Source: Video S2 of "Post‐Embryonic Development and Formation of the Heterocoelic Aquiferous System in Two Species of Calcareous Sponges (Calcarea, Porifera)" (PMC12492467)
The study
The authors collect adult sponges of two species in Brazil, let them release larvae in the laboratory, and follow the living larvae and juveniles by light microscopy to describe metamorphosis and later development.

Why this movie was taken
It is part of the basic description of living larvae of Paraleucilla magna near the time they attach to the substrate. The free-swimming larva (amphiblastula, about 35 µm) has ciliated cells at its anterior pole, granular cells at its posterior pole and an internal cavity; no labels mark these in the larval frame supplied. No genetic treatment or fluorescent marker is described; colours are not reporters. The view is transmitted light, probably phase contrast on an inverted microscope (not stated for this movie). A text card comes first, then a single field of view. The movie is described as real time; no clock or scale bar is visible in the frames supplied.

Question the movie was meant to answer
What, if anything, happens to the shape of the larva and to its two poles around the time of settlement?

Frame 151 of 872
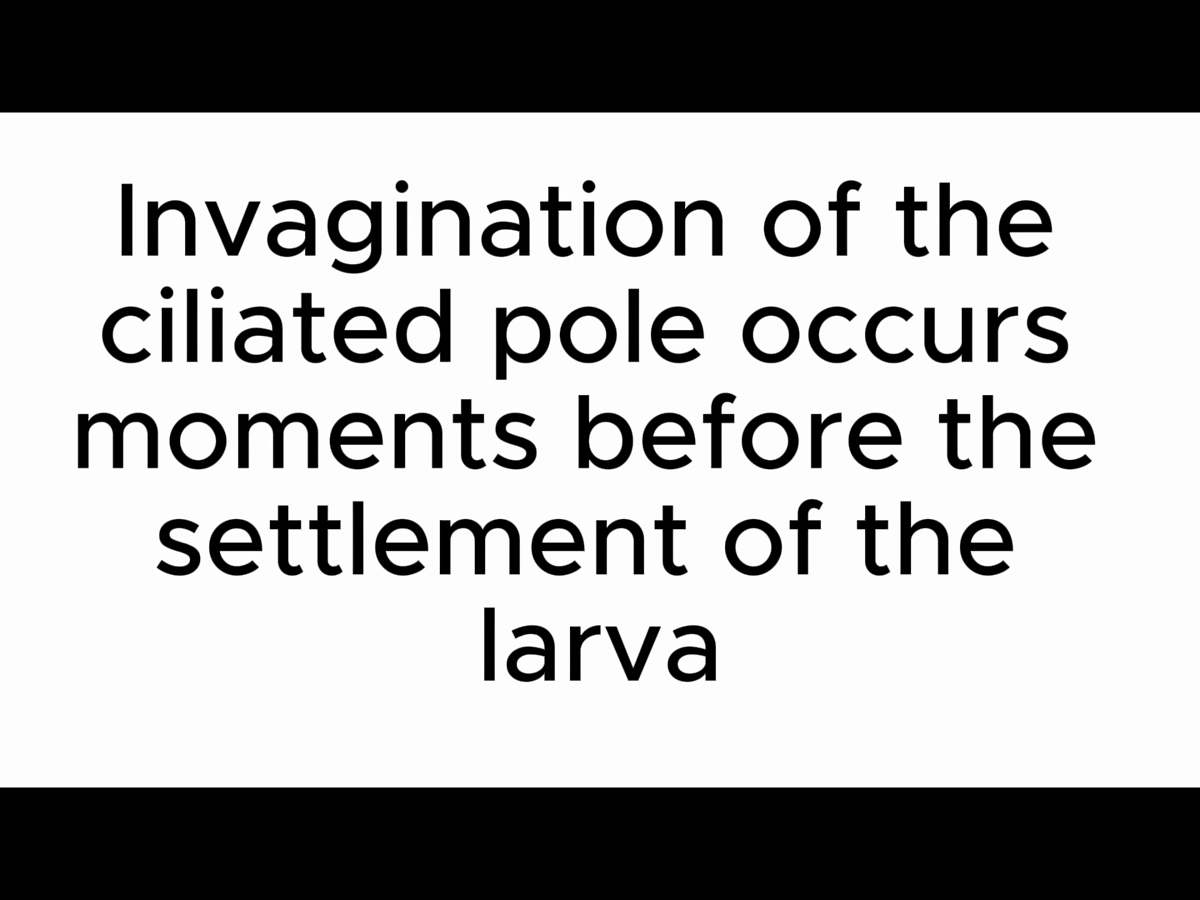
The system is the amphiblastula of the calcareous sponge *Paraleucilla magna*, a hollow swimming larva with two unlike cell populations. Its length is given as about 35 µm, but an unfolded larva in the authors' swimming movie measures about 65 by 50 µm against its scale bar, close to the largest mean size reported elsewhere, 62 µm (PMC3414495). Ciliated cells form the anterior half and drive swimming with their beat, while larger granular cells without locomotory cilia close the posterior half, and both surround an internal cavity. In other calcaronean sponges such as *Sycon*, settlement turns this arrangement inside out: the larva attaches by its anterior pole, the ciliated cells move inward, and the granular cells become the outer cells of the post-larva and later its outer epithelium (PMC3495037). The internalised cells supply choanocytes, among other types, so infolding would both end swimming and set up the juvenile's inside and outside. The cavity probably gives the ciliated layer room to fold into, and the force could come from shape changes in those cells, spreading of the granular cells, or both; an unlabelled movie cannot easily separate these.

No larva is visible yet, so its state cannot be judged. The card gives the authors' conclusion that the ciliated pole invaginates moments before settlement. The test is whether that pole flattens and sinks inward while the larva is still unattached, and whether the granular pole changes with it.

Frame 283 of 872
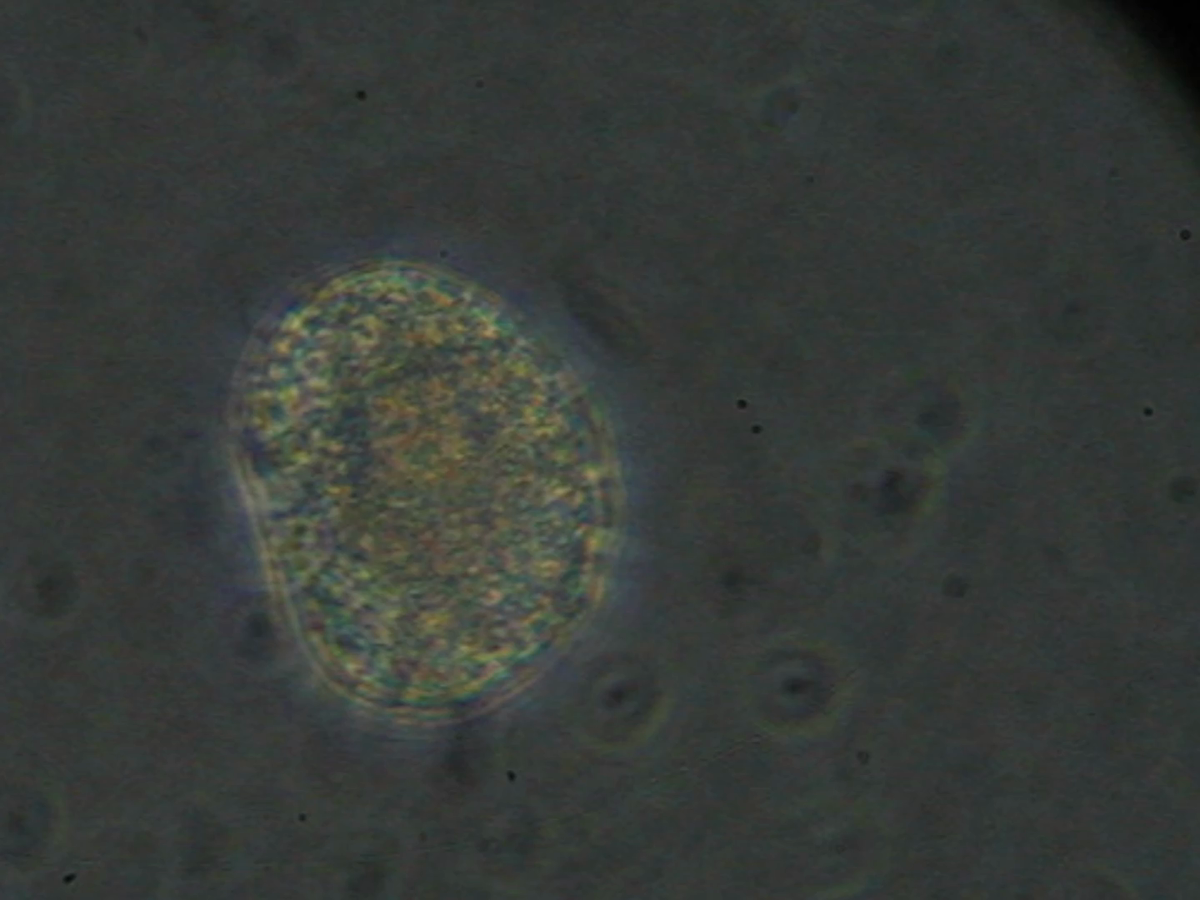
The larva has one flattened, slightly indented face while the rest of its body stays rounded, the shape expected if a cell layer is starting to fold inward. That face is probably the ciliated pole early in invagination: its outline runs nearly straight with a shallow dip, and a darker band lies just inside it. If so, the ciliated cells may be narrowing their outer ends and bending the sheet toward the cavity, though this frame cannot show that. A tilted view or a passing deformation of a soft larva could give the same outline.

The two cell populations cannot be told apart with confidence, because granular material fills the whole view and the browner centre could be the cavity region or cells overlapping in depth. The faint fringe around the body may be beating cilia, but a phase halo would look similar. Attachment cannot be judged yet; a dip that deepens at the same pole would support invagination.

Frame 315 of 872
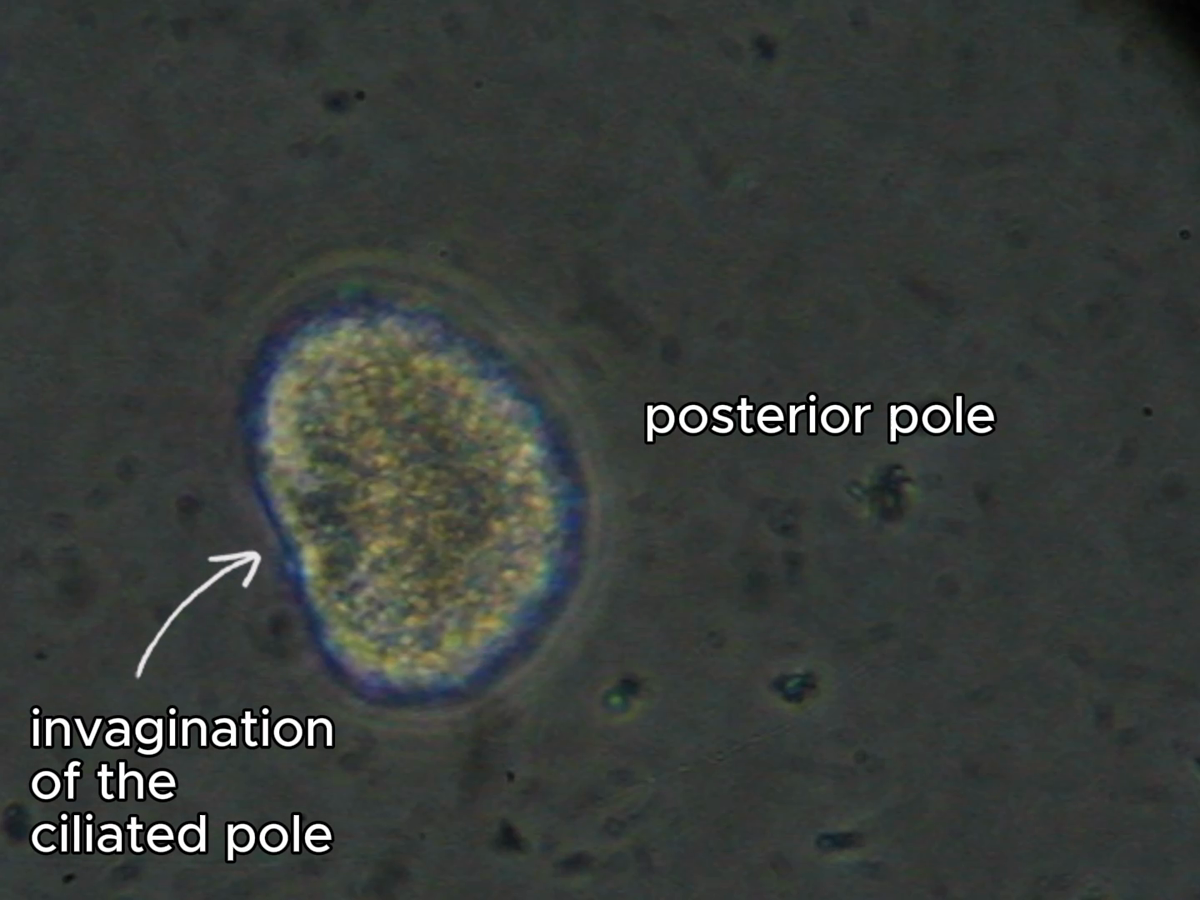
The larva keeps its shallow indentation throughout this interval, and the authors' labels identify that face as the invaginating ciliated pole, with the rounded posterior pole opposite. This supports the earlier tentative identification. The concavity remains through small rocking movements and still shows at a different focal level, which makes a chance view or a flicker in outline less likely. The ciliated sheet is therefore probably held bent, perhaps by narrowed outer cell ends, while the granular pole stays convex and shows no spreading.

Infolding does not measurably advance here: the apparent shrinkage and dark rim in the last frame come with refocusing, since nearby debris sharpens at the same time. The larva shifts slightly back and forth relative to that debris but goes nowhere, so its cilia may still be beating without net swimming. It could be loosely touching the substrate or simply hovering, and attachment remains unproven.

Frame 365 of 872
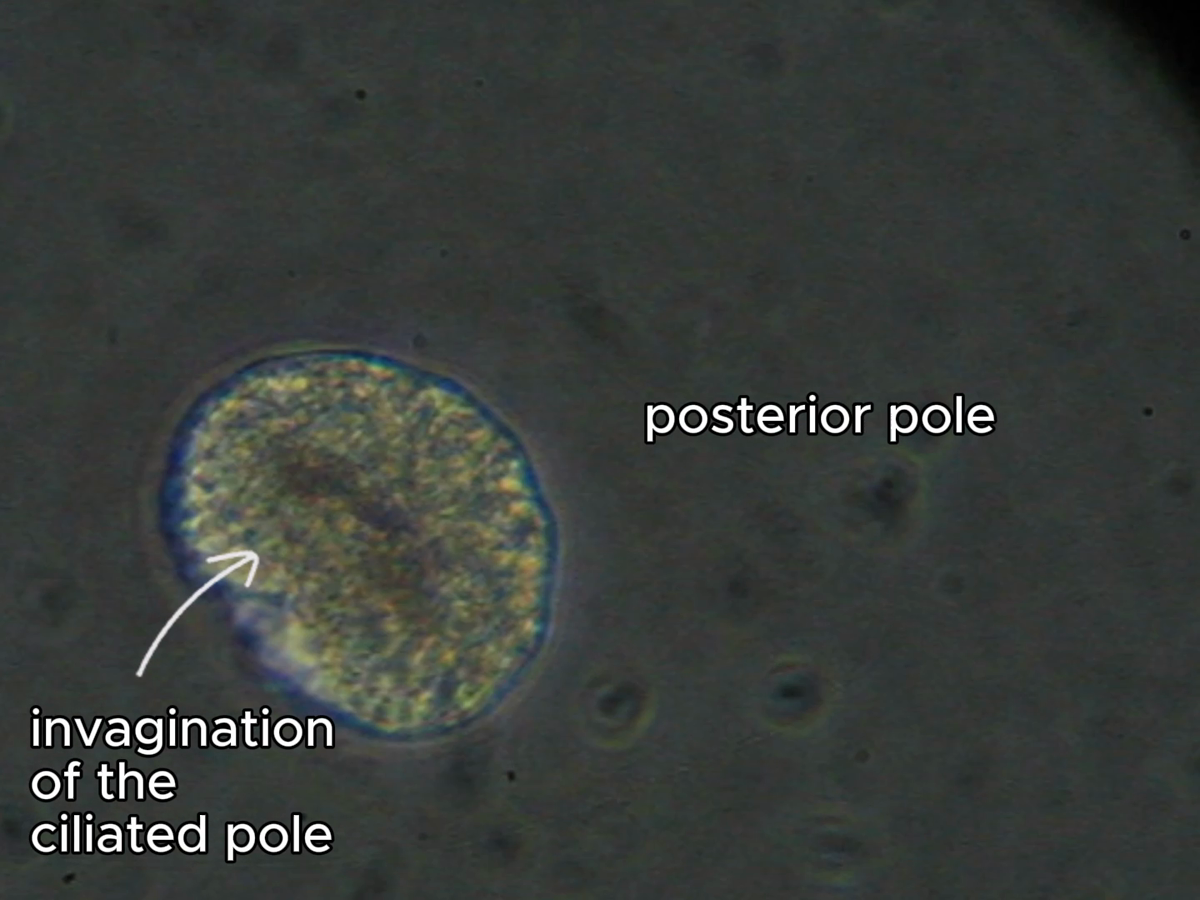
The larva is still folded at its ciliated pole and still mobile. As focus rises from the debris to mid-body, the shallow dip resolves into a notch with overhanging lips, so the ciliated sheet is bent more deeply than the earlier, lower view showed. The sharper notch probably owes more to this optical section than to new infolding. A clear, refractile body lies in its mouth, perhaps matted cilia or shed material.

Inside, a darker band runs roughly parallel to the indented face, consistent with a cavity flattened between the infolding layer and the posterior cells, though overlapping cells could also darken it.

The larva then turns and shifts past the debris: the band tilts with the face, the outline becomes rounder, and the notch shrinks to a small step beside a pale patch. Rolling explains this better than unfolding, though a partial relaxation is possible. Such free turning argues against firm attachment and suggests that some cilia still beat. The posterior pole remains smoothly convex.

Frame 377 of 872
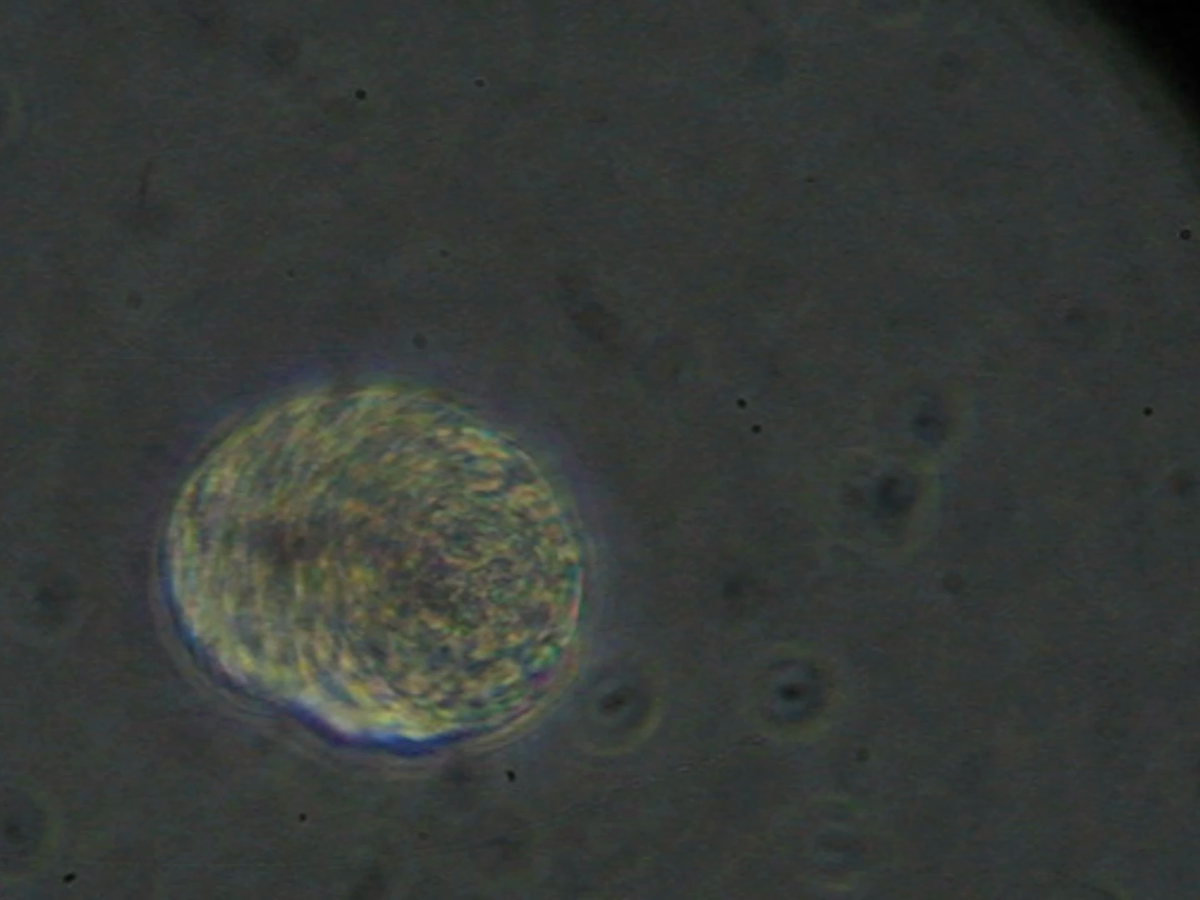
The larva is still motile: it turns slowly at first, then swivels so fast that its granules blur into arcs within a single exposure, covering about 30 degrees over the interval, most of it at the end. The arcs first ring a point inside the body; in the last frame they are sharpest on one flank and longest on the other, so the larva pivots off-centre or shifts as it turns. Nearby debris stays sharp, which rules out camera shake. Beating cilia are the likely motor, since cell shape changes are too slow, though a local current could contribute. Cilia are not resolved.

The step in the ciliated face softens to a flattened edge as the larva turns and focus shifts. A shallow dip then reappears on the same face, carried round with the turn, so the ciliated pole probably remains folded. No deepening or posterior spreading is measurable. Free rotation argues against firm attachment, though a loose pivot contact remains possible.

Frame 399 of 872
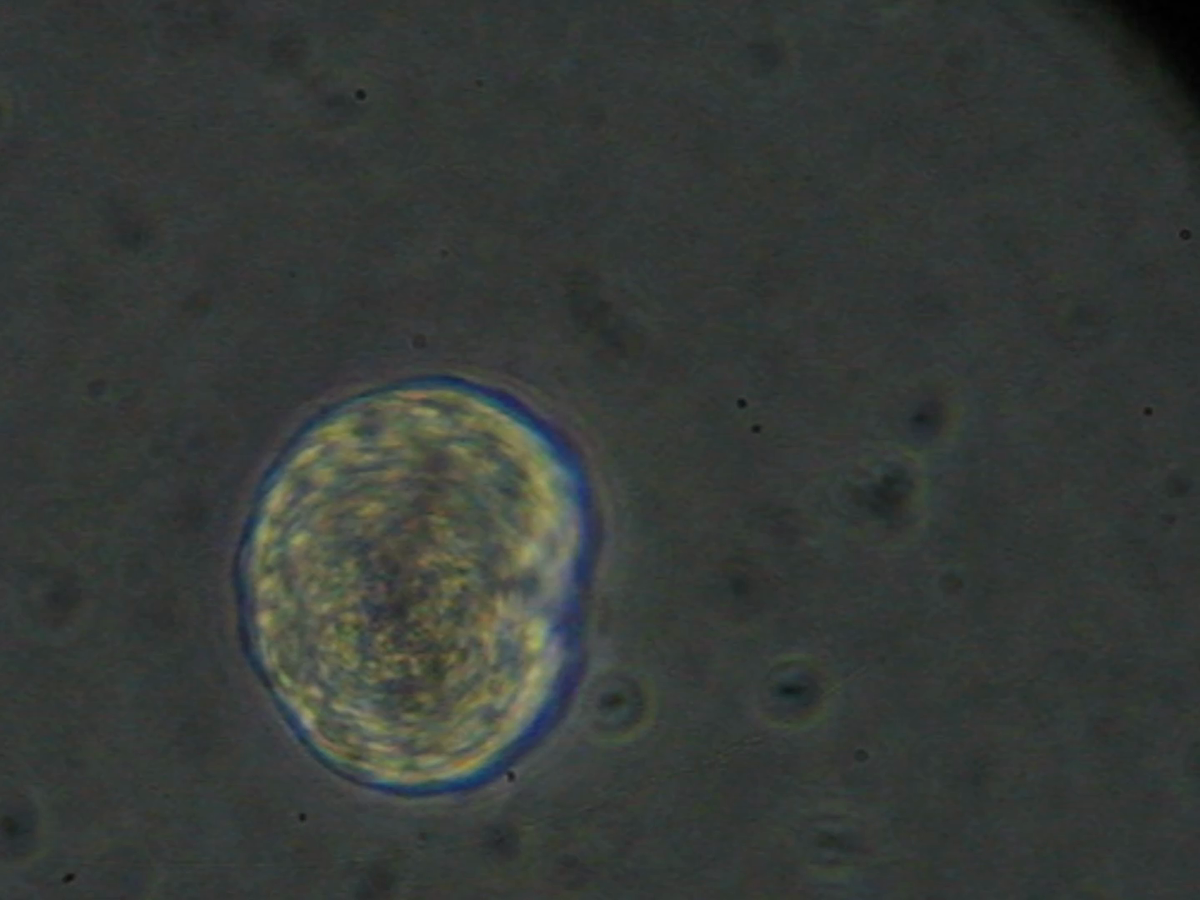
The larva keeps spinning with its ciliated pole still folded in, swinging the indented face through about 110 degrees, nearly a third of a turn, while its centre shifts by only about a tenth of its length. It advances 11 to 21 degrees between successive images, so the turning is uneven but does not stop, even when the granules look briefly sharp. The centre of the granule arcs shifts within the body, which weakens the idea of a fixed pivot contact and argues further against firm attachment. The poles sweep around end over end. The fold need not cause this: an unfolded larva in the authors' swimming movie also circles end over end near the substrate.

The turn also tests the anatomy. The notch, the darker inner band and the body's broad axis rotate together, with the band staying roughly parallel to the indented face. They therefore belong to the body rather than to the lighting, which strengthens the flattened-cavity reading without proving it. The notch sharpens, then softens as focus changes, so no deepening can be claimed. The posterior pole stays convex, with no visible spreading of granular cells.

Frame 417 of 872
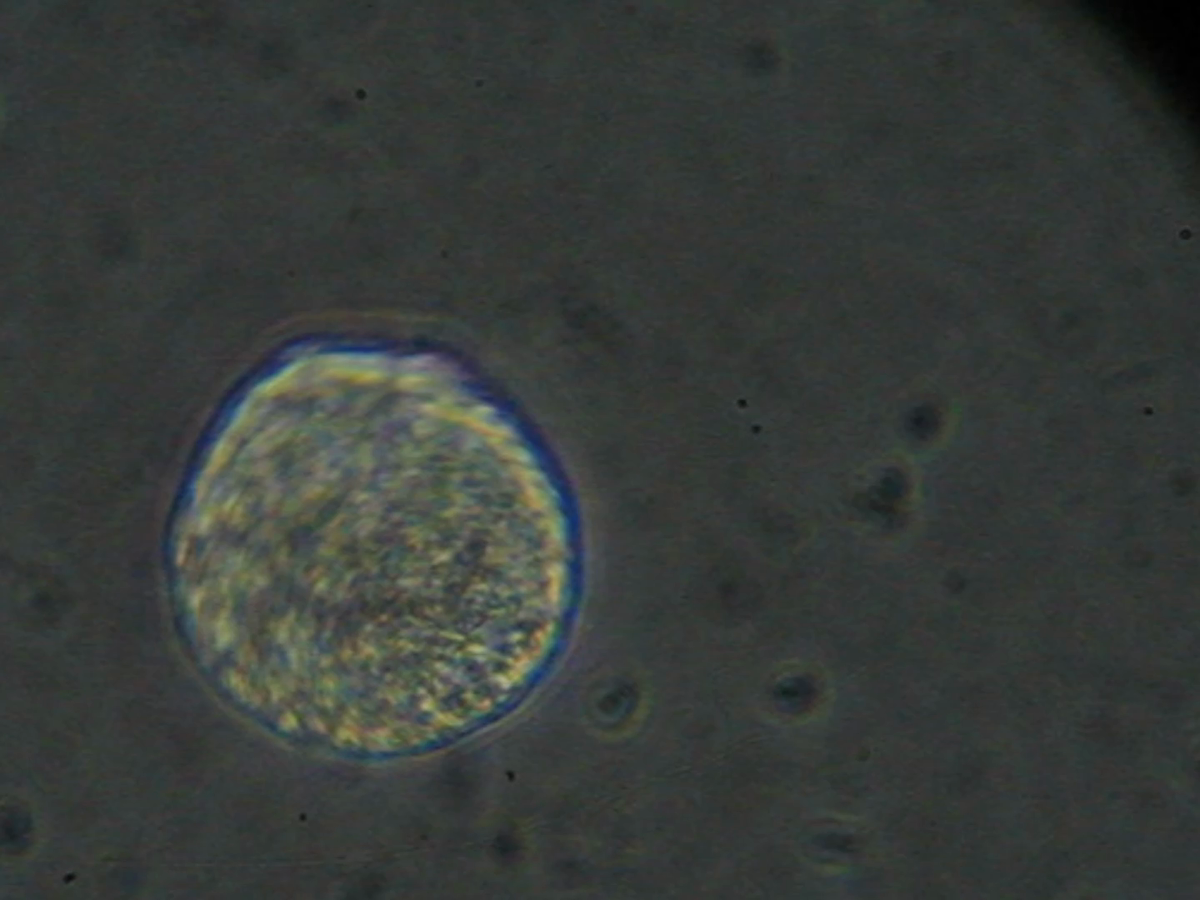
The larva keeps turning under its own power and now seems to tip out of the viewing plane. The indented ciliated face swings through most of another quarter turn, about 85 degrees, while the body shifts roughly an eighth of its length past the debris. The granules are sharp for a moment mid-turn, then smear again; by the end they are sharpest well off-centre and more blurred across the body. Rotation is therefore mixed with drift around a moving centre, again unlike firm attachment.

During the turn the notch shallows into a flat facet, the inner band loses its definition, and the pole-to-pole dimension appears to grow until the outline is nearly round. A cap-shaped larva viewed obliquely would look like this. The change takes so little real-time video that tilting is likelier than the ciliated sheet unfolding, though partial relaxation cannot be excluded. The pole-to-pole shortening seen in profile is thus partly view-dependent. The granular pole remains convex, without visible spreading.

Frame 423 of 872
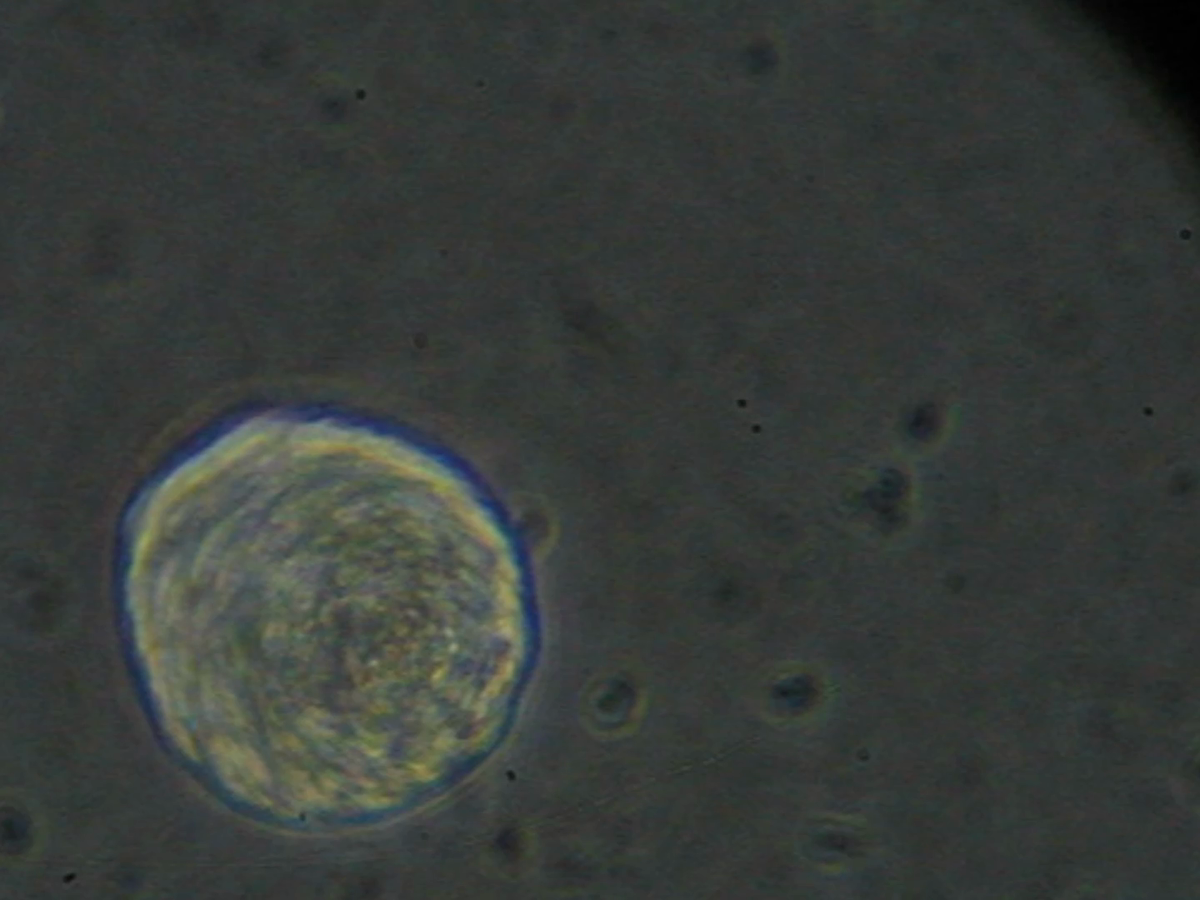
The larva is still spinning, by nearly 40 degrees, and now also travels, sliding about a fifth of its own diameter and uncovering a debris particle that lay beneath or above its edge. The debris around it stays put. A body fixed at one point could not do this, so it is not firmly attached. The granules are first sharpest far from the body's centre and then nearer to it, as expected if drift weakens while spin continues. Surviving ciliary beat is the likely drive, though a current could add to the drift. The slide does not run toward the flattened side, so this is not directed swimming led by the ciliated pole.

That side turns with the granules as a flat facet ending in a blunt corner, which softens by the end. It is continuous with the notch followed through the turn, so it is probably the rim of the ciliated pole as that face tilts out of profile. No notch shows in this view, so neither deeper infolding nor relaxation can be claimed. The opposite side stays broadly convex, with no visible granular-cell spreading.

